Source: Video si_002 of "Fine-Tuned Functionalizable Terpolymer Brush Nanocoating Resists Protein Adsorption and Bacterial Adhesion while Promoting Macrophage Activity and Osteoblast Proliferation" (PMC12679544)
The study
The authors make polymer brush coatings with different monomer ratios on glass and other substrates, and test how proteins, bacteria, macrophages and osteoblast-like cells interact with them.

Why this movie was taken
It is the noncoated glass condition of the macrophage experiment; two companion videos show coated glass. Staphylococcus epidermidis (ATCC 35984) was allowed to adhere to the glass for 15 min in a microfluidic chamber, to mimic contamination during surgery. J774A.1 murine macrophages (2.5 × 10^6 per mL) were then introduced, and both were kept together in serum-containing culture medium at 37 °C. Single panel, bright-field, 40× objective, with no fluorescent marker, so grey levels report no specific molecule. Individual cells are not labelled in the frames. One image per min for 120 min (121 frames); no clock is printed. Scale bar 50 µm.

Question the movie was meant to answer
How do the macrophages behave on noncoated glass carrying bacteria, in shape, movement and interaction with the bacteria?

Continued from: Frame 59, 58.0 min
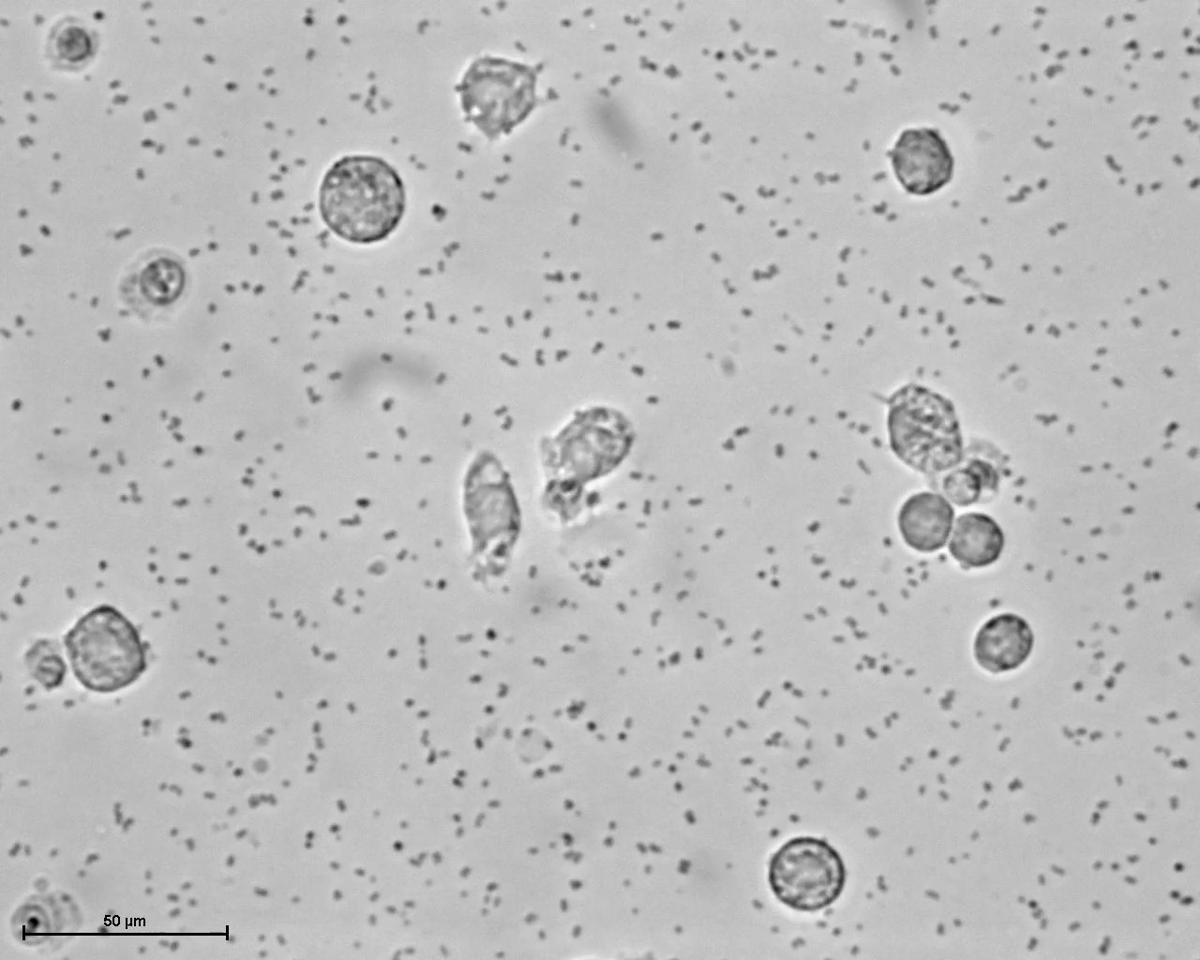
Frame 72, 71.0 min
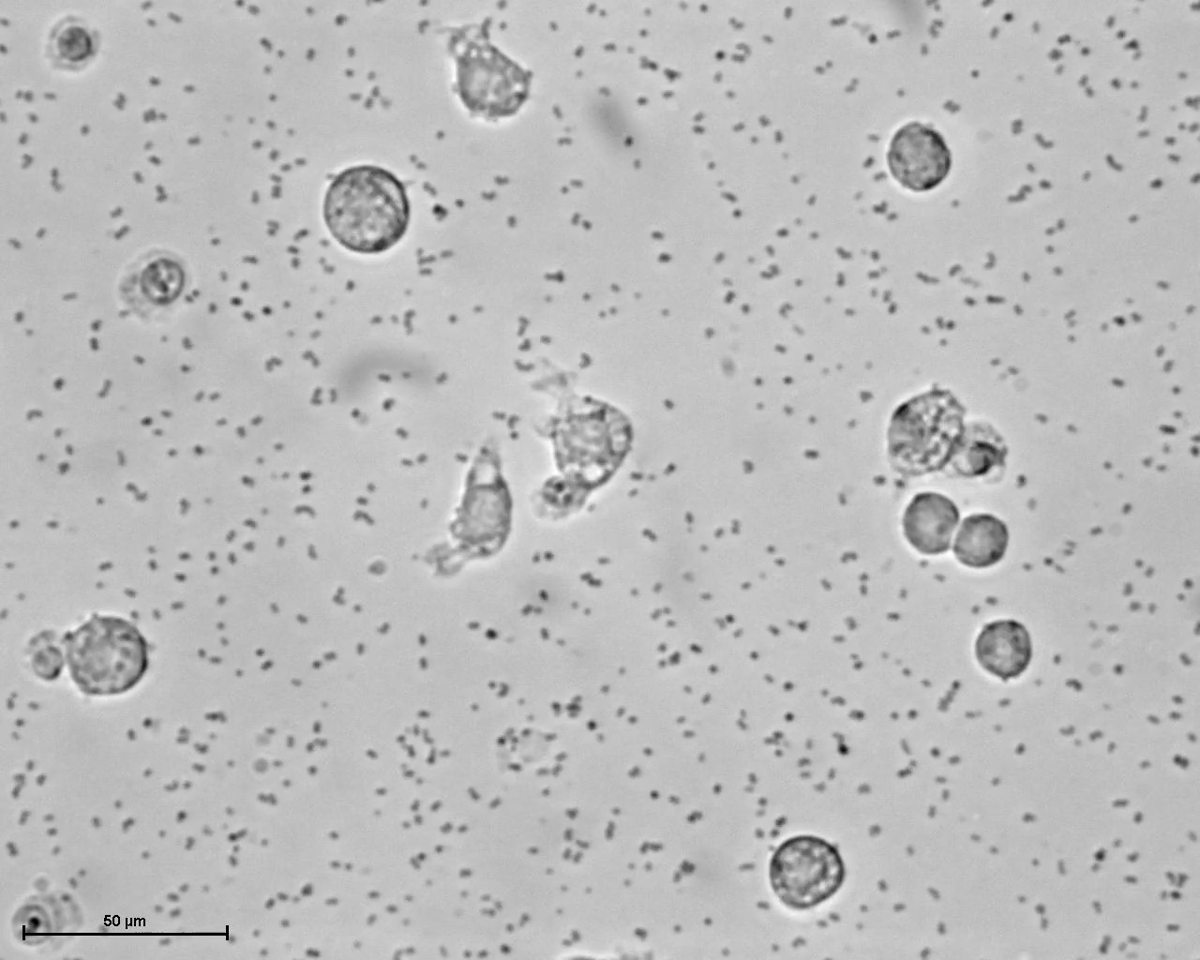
The cluster macrophage turns back to the damaged bodies. It first ruffles on the far side at 60–64 min, but at 64 min it also reaches down along the bodies, and by 67 min it has swung broadside against them. By 71 min they have moved about 7 µm away from the two smooth cells, still beside the macrophage. Probably they are stuck to it and pulled by its contraction. The pale round body is no longer distinct, but overlap explains this as well as engulfment.

The central macrophage reverses polarity again. It throws jagged folds around its granular body until about 62 min without enclosing it and stays elongated toward it until about 66 min, then broadens at the opposite end and by 70–71 min sends a thin, jagged veil among nearby cocci. The neighbour keeps a tapered pole and extends a small forked foot at the other, while the uppermost cell pushes out an arm from 64 min. The lower-left cell ruffles at 62 min, then rounds, so its regripping failed.

Cocci remain abundant, with no resolved uptake.

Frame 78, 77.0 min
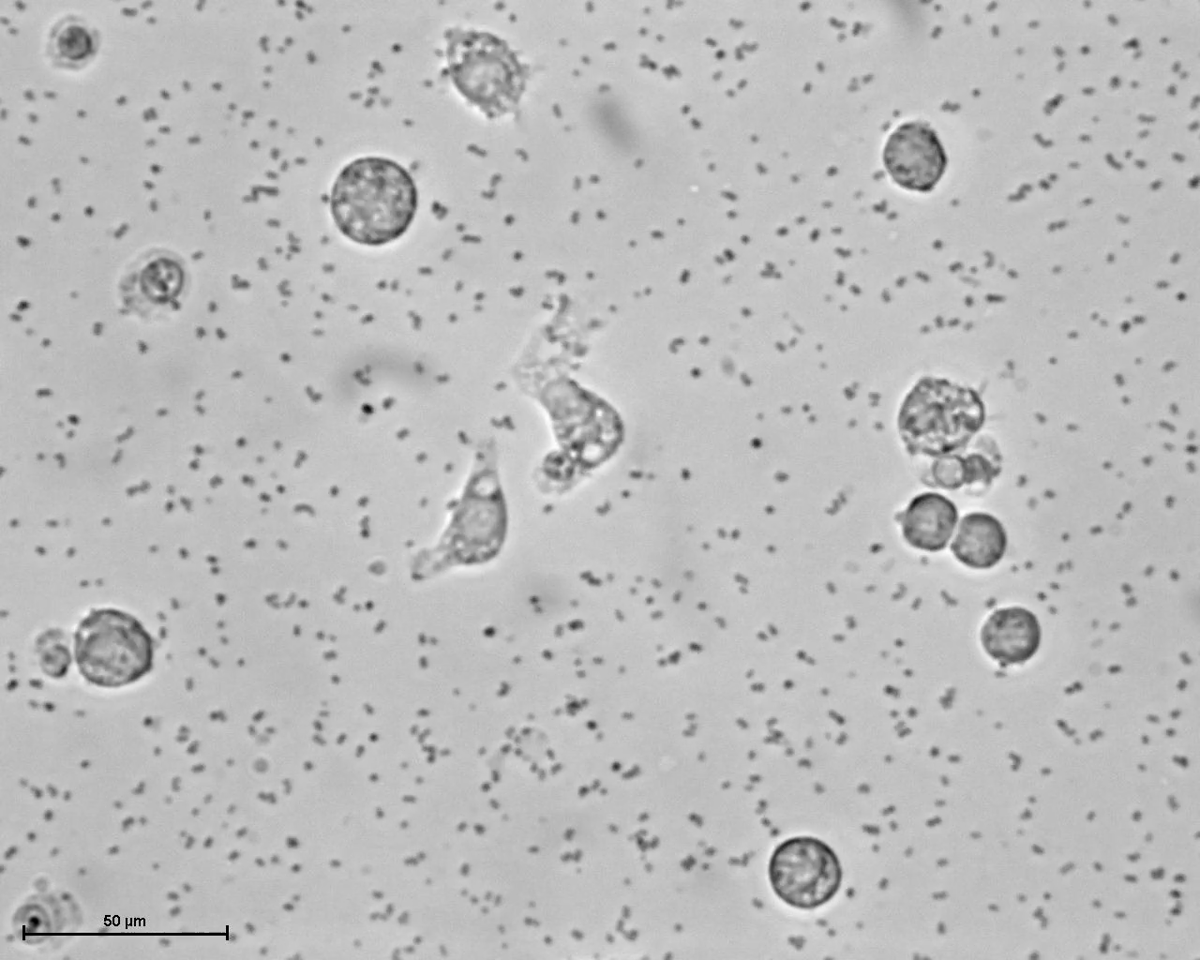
The cluster macrophage releases the damaged bodies again, and this settles a doubt from 71 min: the pale round body had been overlapped, not engulfed. It re-emerges at the macrophage's edge by 72–73 min and lies fully outside it at 77 min, while the macrophage has shifted about 5 µm away and bears fine spikes on its far side. Contact is therefore repeated but still not productive.

The central macrophage extends its new front and begins to move into it. The veil grows unevenly, and by 77 min it reaches about 20 µm farther among the cocci. The rounded central part of the cell, probably holding the nucleus, moves about 8 µm toward it, mostly in the last 2 min, while the body narrows and bends and the granular body stays at the rear. Actin is probably driving the sheet, and contraction moving the nucleus, faster than the rear can detach. Dark grains in the veil could be cocci or vesicles, so uptake remains unresolved.

The neighbour merges its forked foot into one tapered end, and the uppermost cell withdraws its arm and becomes spiky. Several round macrophages shift a few µm without spreading, so they are probably loosely held.

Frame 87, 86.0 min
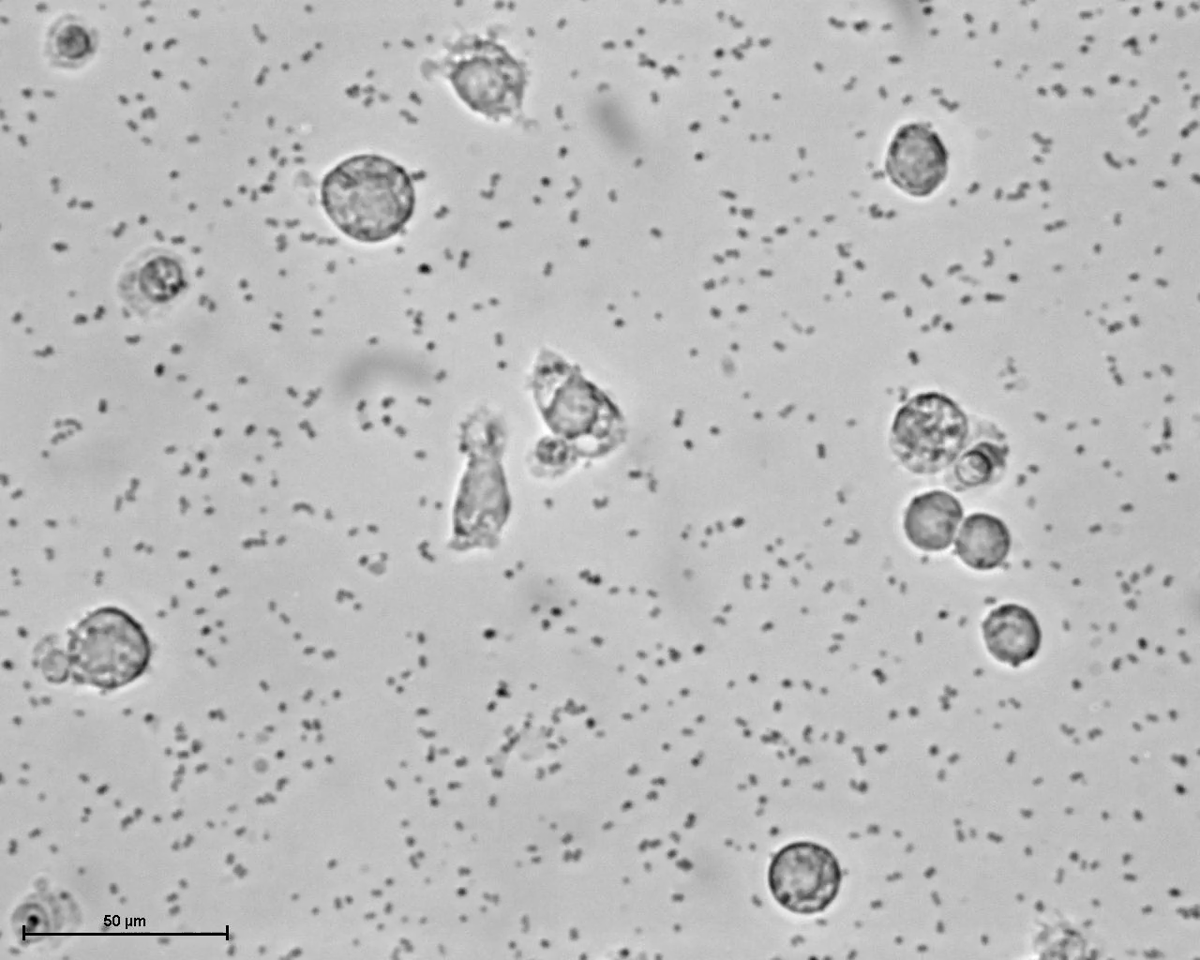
The macrophages again fail to turn protrusion into sustained travel. The central cell's veil narrows by 80 min, swings aside by 82 min and shrinks to a short, vesicle-bearing wedge by 86 min, pulled back about 12 µm. The rear and granular body barely move, and the nuclear region keeps its forward place without gaining more. Contraction therefore probably pulled in a poorly anchored front while the rear held.

The neighbour does the opposite: it frees its tapered foot by 80 min, spreads a ragged end at the other pole, and its body follows about 6 µm, a small productive step.

The cluster macrophage ruffles, then throws out a process away from the damaged bodies at 82 min, loses it by 84 min and rounds up. The pale body shifts about 7 µm onto the ragged one, but both stay outside the macrophage.

A spiky cell appears at the field's lower edge at 84–86 min, perhaps crawling in. Cocci remain abundant, with no resolved uptake.

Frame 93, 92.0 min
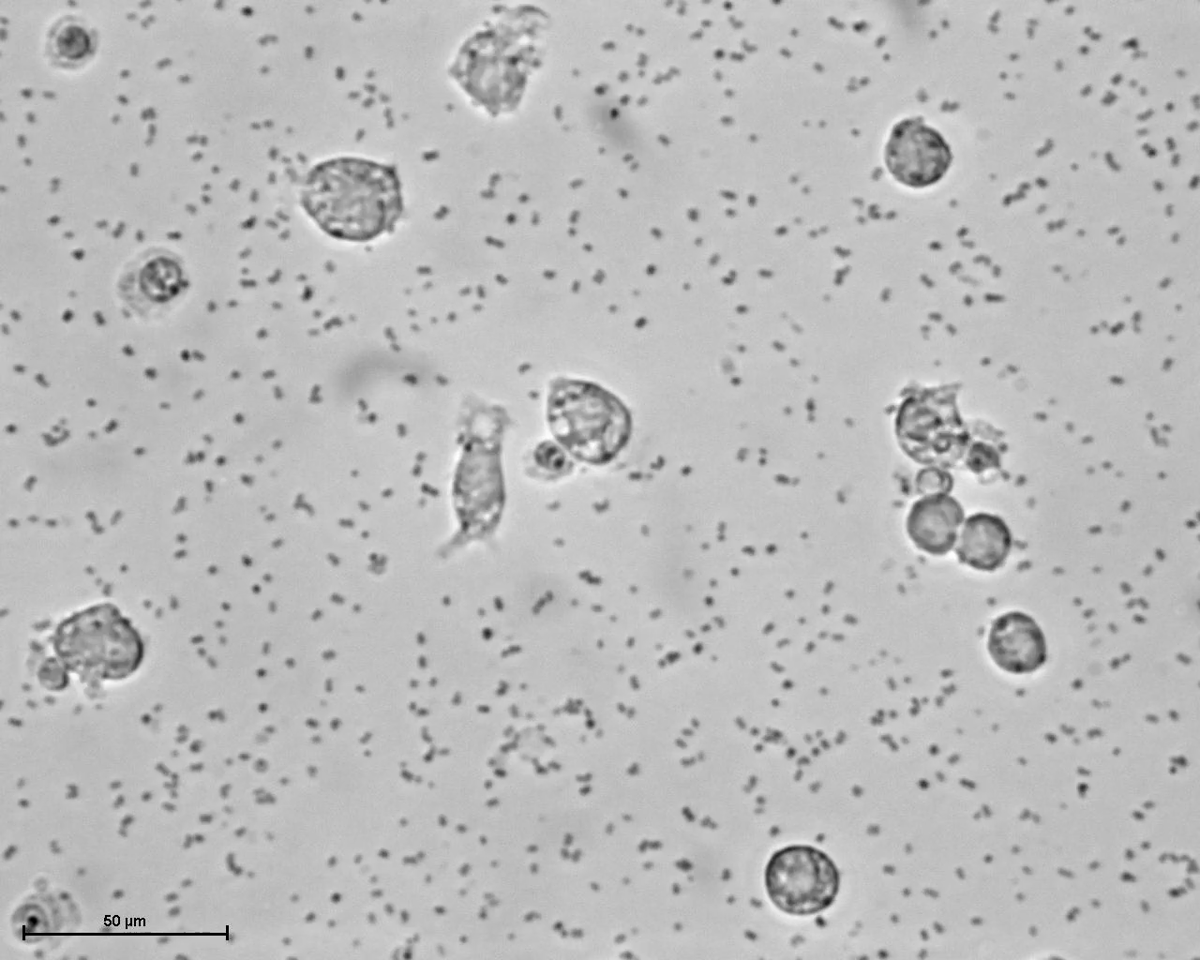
More macrophages are now gripping the glass, and one that had stayed round all along joins late. The large round cell below the uppermost one puts out a thin veil by 87–89 min, then becomes broad and angular by 92 min, its body shifting about 4 µm that way. Readiness to spread therefore differs between cells and can come late, perhaps as adhesions slowly build. The lower-left cell turns lobed against the ragged body, and the uppermost spreads a jagged sheet.

The central cell instead draws in its wedge by about 88 min, tries a brief spike at 89 min and ends compact, granular body attached. Its neighbour stretches and grows a thin process from one pole; the tip moves out about 4 µm from 89 to 92 min while the body stays put, so it is more likely a new probe than a trailing tail.

The cluster macrophage bulges toward the smooth cells at 88–89 min; the pale body moves about 10 µm from the ragged one to lie between them. It was probably dragged, not engulfed, as the macrophage then ruffles on its far side.

The spiky cell at the lower edge leaves by 92 min, so it was not crawling in. Cocci remain abundant, with no resolved uptake.

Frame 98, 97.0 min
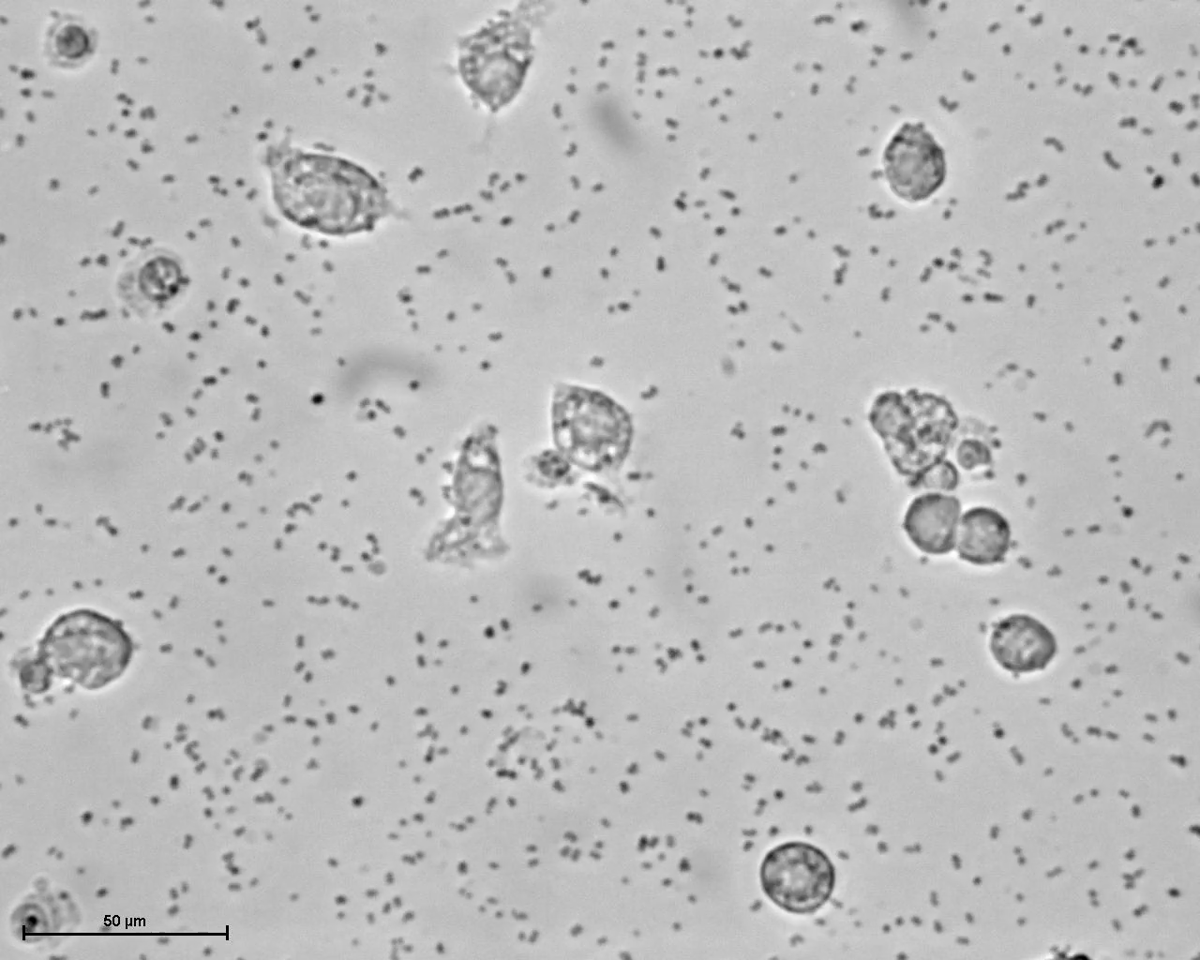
The late-spreading macrophage below the uppermost cell now makes the clearest front-to-rear crawl among the recent steps. Its veil extends from 93 min, and by 97 min the cell is about 30 µm long, with a ragged front and a tapered rear ending in a fine point. The body has followed about 6 µm, so probably actin pushes the front while myosin draws in a rear that still clings slightly.

The central cell's neighbour reverses polarity. Its thin process becomes the new front: it forks by 94 min, swells and opens into a vesicle-rich foot about 19 µm wide, while the opposite broad end narrows. The central cell tries a small veil beside its granular body from 96 min.

The lower-left macrophage rounds and shifts about 4 µm with its ragged body, which is therefore probably bound to it. The cluster macrophage loses its ruffles, then bulges away from the damaged bodies, which stay outside. Cocci touch several margins, but no uptake is resolved.

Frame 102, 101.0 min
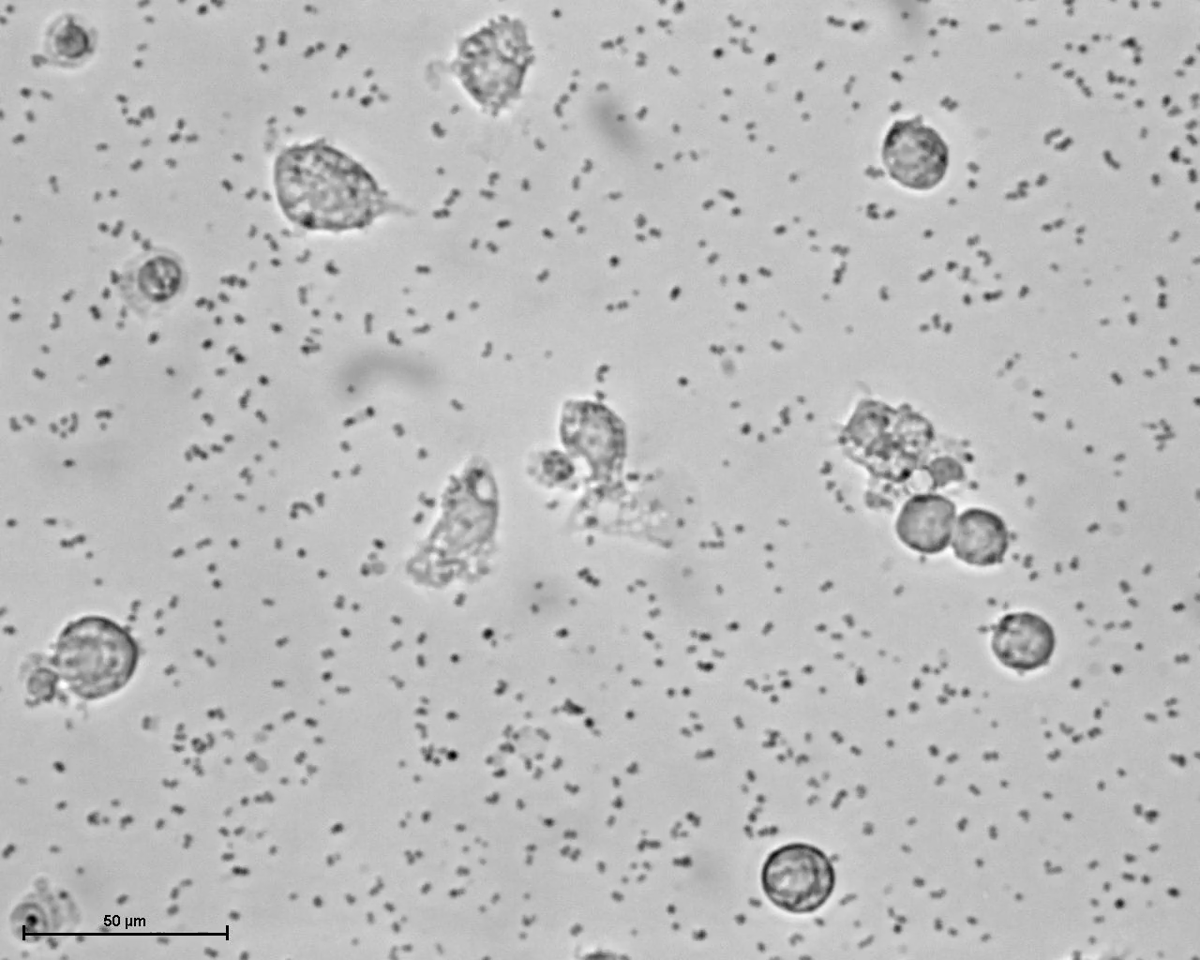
The central macrophage and its neighbour are now using the same machinery with different results. The central cell builds its small veil into a sheet, a loop by 98 min that fans out by 101 min to about 30 µm wide and full of vesicles. Its body narrows but hardly moves, so actin is probably advancing the edge without the rear letting go. The neighbour does release its rear: the end opposite its new foot draws in about 8 µm and the body follows the foot, a real step.

The late-spreading cell loses its ragged front and stays tethered by a fine tail, so the crawl I highlighted at 97 min was not sustained. The uppermost cell withdraws its arm and tries a small veil on another side.

The cluster macrophage reaches along the pale body at 98–99 min, then shifts about 7 µm away and becomes lobed and spiky. The ragged body comes about 8 µm closer, probably pulled. The pale body looks smaller and brighter, perhaps partly covered, but is still visible. Cocci remain abundant, with no resolved uptake.

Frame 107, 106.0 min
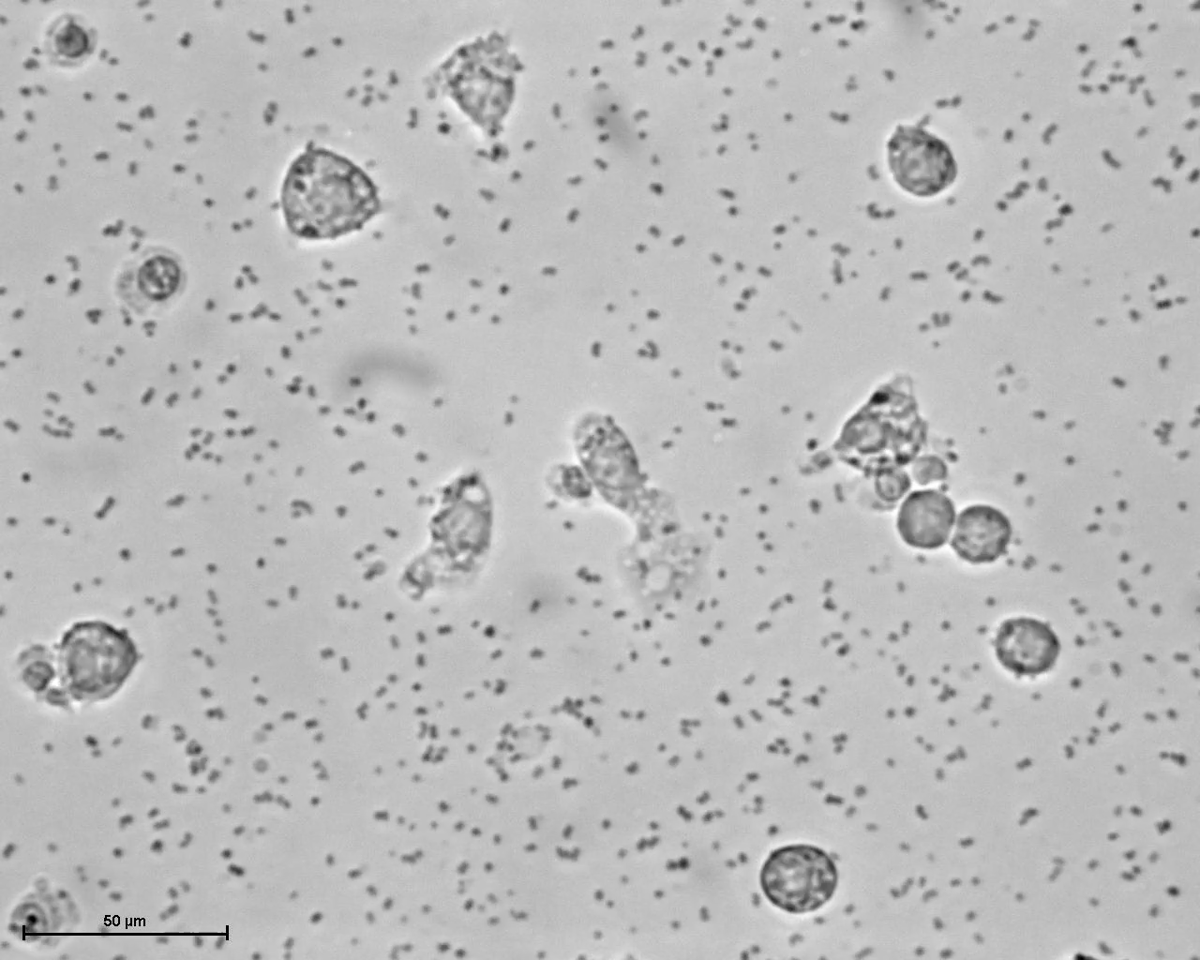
The central macrophage now couples its front to its rear, so my remark at 101 min that the rear was not letting go no longer holds. Its sheet thickens and draws in at 103–104 min, then sends out a thin, vesicle-rich veil in a turned direction by 106 min, leaving the cell about 50 µm long with a narrow neck. The body and attached granular body follow about 6 µm, so contraction probably paused the front while freeing the rear.

The neighbour's foot shrinks to a narrow process and its step stalls. The late-spreading cell resorbs its tail and becomes three-cornered, while the uppermost extends two arms by 104–105 min, then shortens them.

The cluster macrophage spreads away from the smooth cells, compacts by 104 min and extends a pointed process. The pale body shifts about 7 µm and shows its whole outline by 106 min, so it was again covered, not engulfed. A dense spot persisting at this macrophage's edge could be a fold or cocci. Bacteria remain abundant, with no resolved uptake.

